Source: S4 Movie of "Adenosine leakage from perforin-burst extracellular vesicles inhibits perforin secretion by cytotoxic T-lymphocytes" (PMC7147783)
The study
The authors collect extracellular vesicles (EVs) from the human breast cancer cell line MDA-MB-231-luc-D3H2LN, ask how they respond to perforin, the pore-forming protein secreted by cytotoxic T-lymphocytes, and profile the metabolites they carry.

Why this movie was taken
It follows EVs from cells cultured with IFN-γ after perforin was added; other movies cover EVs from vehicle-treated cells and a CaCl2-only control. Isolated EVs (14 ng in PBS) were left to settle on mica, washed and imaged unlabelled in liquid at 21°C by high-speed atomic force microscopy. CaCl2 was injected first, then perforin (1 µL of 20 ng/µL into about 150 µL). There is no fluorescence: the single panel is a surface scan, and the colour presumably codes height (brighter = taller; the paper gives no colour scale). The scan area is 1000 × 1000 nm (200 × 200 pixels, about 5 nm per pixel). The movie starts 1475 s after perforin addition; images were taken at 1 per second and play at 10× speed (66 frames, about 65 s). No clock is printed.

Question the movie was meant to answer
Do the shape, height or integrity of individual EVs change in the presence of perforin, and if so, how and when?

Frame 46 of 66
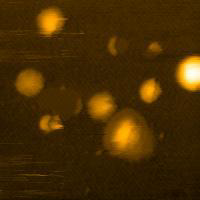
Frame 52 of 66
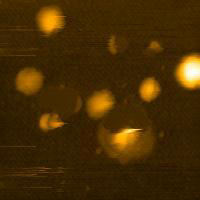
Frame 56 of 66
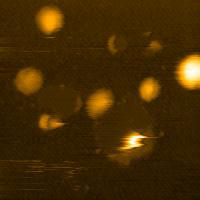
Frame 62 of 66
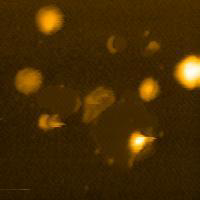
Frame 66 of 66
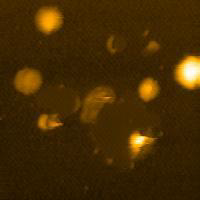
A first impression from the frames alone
Abrupt one-sided opening with a moving front that leaves a bilayer-thin sheet past the old margin. Seen: after 49 s of nearly constant outline, one side drops to a flat sheet within one or two scans. A sharp front crosses the vesicle over about 5 s while the far side stays raised. Established: vesicles on mica can rupture into supported bilayer, often faster than one scan. Inference: a front lasting seconds suggests rupture slowed by cargo, protein or adhesion, or peeling by the tip, rather than free pore opening. This is the clearest integrity loss in the movie, but the front lies along a scan line, so perforin cannot be separated from tip force.

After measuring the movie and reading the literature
Vesicle bursts from one side into flat membrane
One large cancer-cell vesicle opened at its edge and, over about ten seconds, became a flat membrane sheet about 3 nm high around a leftover tall core; the paper already shows this burst, and the movie cannot say whether perforin or the scanning tip set it off.

What caused this burst is untested: there is no perforin-free recording of these vesicles at this age, no rotated scan and no force series. What is seen is a real event in one vesicle, already shown by the authors.

For 49 seconds the vesicle barely changes (area -4%). In frame 50 the edge facing its neighbour is disturbed at about scan lines 116-120; a frame later that side is flat. On the left the boundary then travels at about 28 nm/s to the far margin near frame 60, but it stalls at the core. "About 5 s across the vesicle" is too tidy: it takes about 10 s and never clears the core. The core's measured peak rises from 57 to 88 nm while raised volume falls by about a third, though that peak may be tip-broadened.

The sheet is about 3 nm high, like an older disc in the same field and close to the 3.15 nm reported for bare bilayer. It reaches about 35-70 nm past the old margin, which favours membrane spreading on mica over simple loss of a lid. Edge-first rupture of this kind is argued for liposomes, and slow single-vesicle rupture is precedented.

Several-second openings occur in 4 of 6 vesicles that burst or collapsed after perforin; 2 of 6 were fast. S5 shares S4's recording, so only S2 and S3 are independent. Slowness is therefore common here but not general.

The front lies along the scan line only in frames 51-52, then rotates to 48 degrees; 1 of 4 measured openings began near the scan direction. Continuous peeling by the tip is unlikely. The tip as trigger remains open, because the first change appears where the tip crosses the edge that opens.

Perforin cannot be credited from this movie. In S1, 0 of 3 vesicles burst, but only about 1.6 bursts would be expected at the perforin-movie rate, and S1 uses different vesicles and another cantilever. Its tallest vesicle also lowered without perforin. The bulk assay supports membrane damage, but for IFN-gamma vesicles it is starred only at 200 ng/mL, above the roughly 130 ng/mL used here. My automatic burst detector also gave false alarms in S1 and S3 and is not relied on.

S2A Fig and the movie legend already report the burst; S3 Fig and Fig 2 add no front or sheet measurement. What remains new is a small measurement on one vesicle.

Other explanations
1. Tip. FOR: onset lies in the scan lines where the tip crosses the edge that opens; early front parallel to the scan with bright streaks. AGAINST continued line-by-line peeling: front rotates to 48 deg; first large flattened patch is within 15 deg of the scan line in 1 of 4 openings (S4 -13 deg; S2 25 and 57 deg; S3 72 deg; the S3 tracking is noisy after its first frame); slow scan appears to run up the image, against the front (1 scan-split frame, S5 141; inference). S1 vesicles survived a gross feedback-loss frame (272) without bursting. Trigger 45%; whole front under 15%.
2. Perforin. FOR: all 6 events follow perforin; in bulk, RNase A removes miR-16 after perforin, starred at 100 and 200 ng/mL for vehicle EVs but only at 200 ng/mL for IFN-gamma EVs. AGAINST: the AFM dose is about 130 ng/mL (1 uL of 20 ng/uL in about 150 uL); the S4 burst comes about 1525 s after addition; S1 is vehicle EVs, a different cantilever, before perforin. My dome counts give 6 events in about 3,450 vesicle-seconds, so about 1.6 expected in S1's 921; 0 seen has P about 0.2. 25%.
3. Spontaneous or Ca2+/adhesion. FOR: an old disc of the same height is present at frame 1, though already 1475 s after perforin; the tallest S1 vesicle lowers 65 -> 49 nm gross without perforin. AGAINST: 0 of 3 S1 vesicles burst. 30%.
4. Imaging artefact: under 3%; the sheet persists for 120 s in S5.

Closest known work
Nearest: PMC7147783 (source, opened) shows the same burst. Left as new: only the measured front speed, its stall at the core, and the sheet height and spread, for one vesicle.
PMC2680641 (opened): liposomes on silica; favours rupture at the highly curved edge with membrane rolling onto the substrate; discusses an AFM report of far slower single-vesicle rupture, attributed to cholesterol. Same mechanism class; differs in synthetic vesicles and ensemble data.
PMC9097520 (opened): giant lipid and polymer vesicles fuse to glass as heart or circular patches; lipid ones often in a cascade; fusion takes seconds. Differs: tens-of-micrometre scale, no EVs.
PMC6957514 (opened): HS-AFM, vesicles to patches on mica with Ca2+, 3.15 nm. Differs: liposomes, annexin.
PMC7396484 (opened): imaging force deforms soft vesicles, deep indentation can rupture them.
PMC5680215 (search abstract only): cell-derived vesicles resist rupture because of protein and cholesterol.

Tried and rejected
Automatic burst detector: it found known bursts in S4, S5 and S2 but also fired in S1 (frames 55, 157, 222, 275) and many times in S3 (110 frames over threshold). Viewing the S1 triggers showed tip parachuting, frame shifts and a feedback loss, no burst; the S3 triggers viewed were shifts and scan-size distortion. So the detector is not specific and the S1 zero rests on viewing sampled and triggered frames. S3 burst was not in its first 15 listed peaks.
Whole-sheet segmentation merged neighbouring objects (5773 px, columns 36-163); replaced by radial profiles, discarding rays at 30, 60, 75 and 210 deg.
S5 as an independent repeat: rejected. Front always along the scan axis: rejected. Neighbour burst caused by the arriving sheet: one case, suggestive only (peak 44.6 -> 27.4 nm, frames 56-59). S2/S3 sheet heights not compared: backgrounds unmatched.

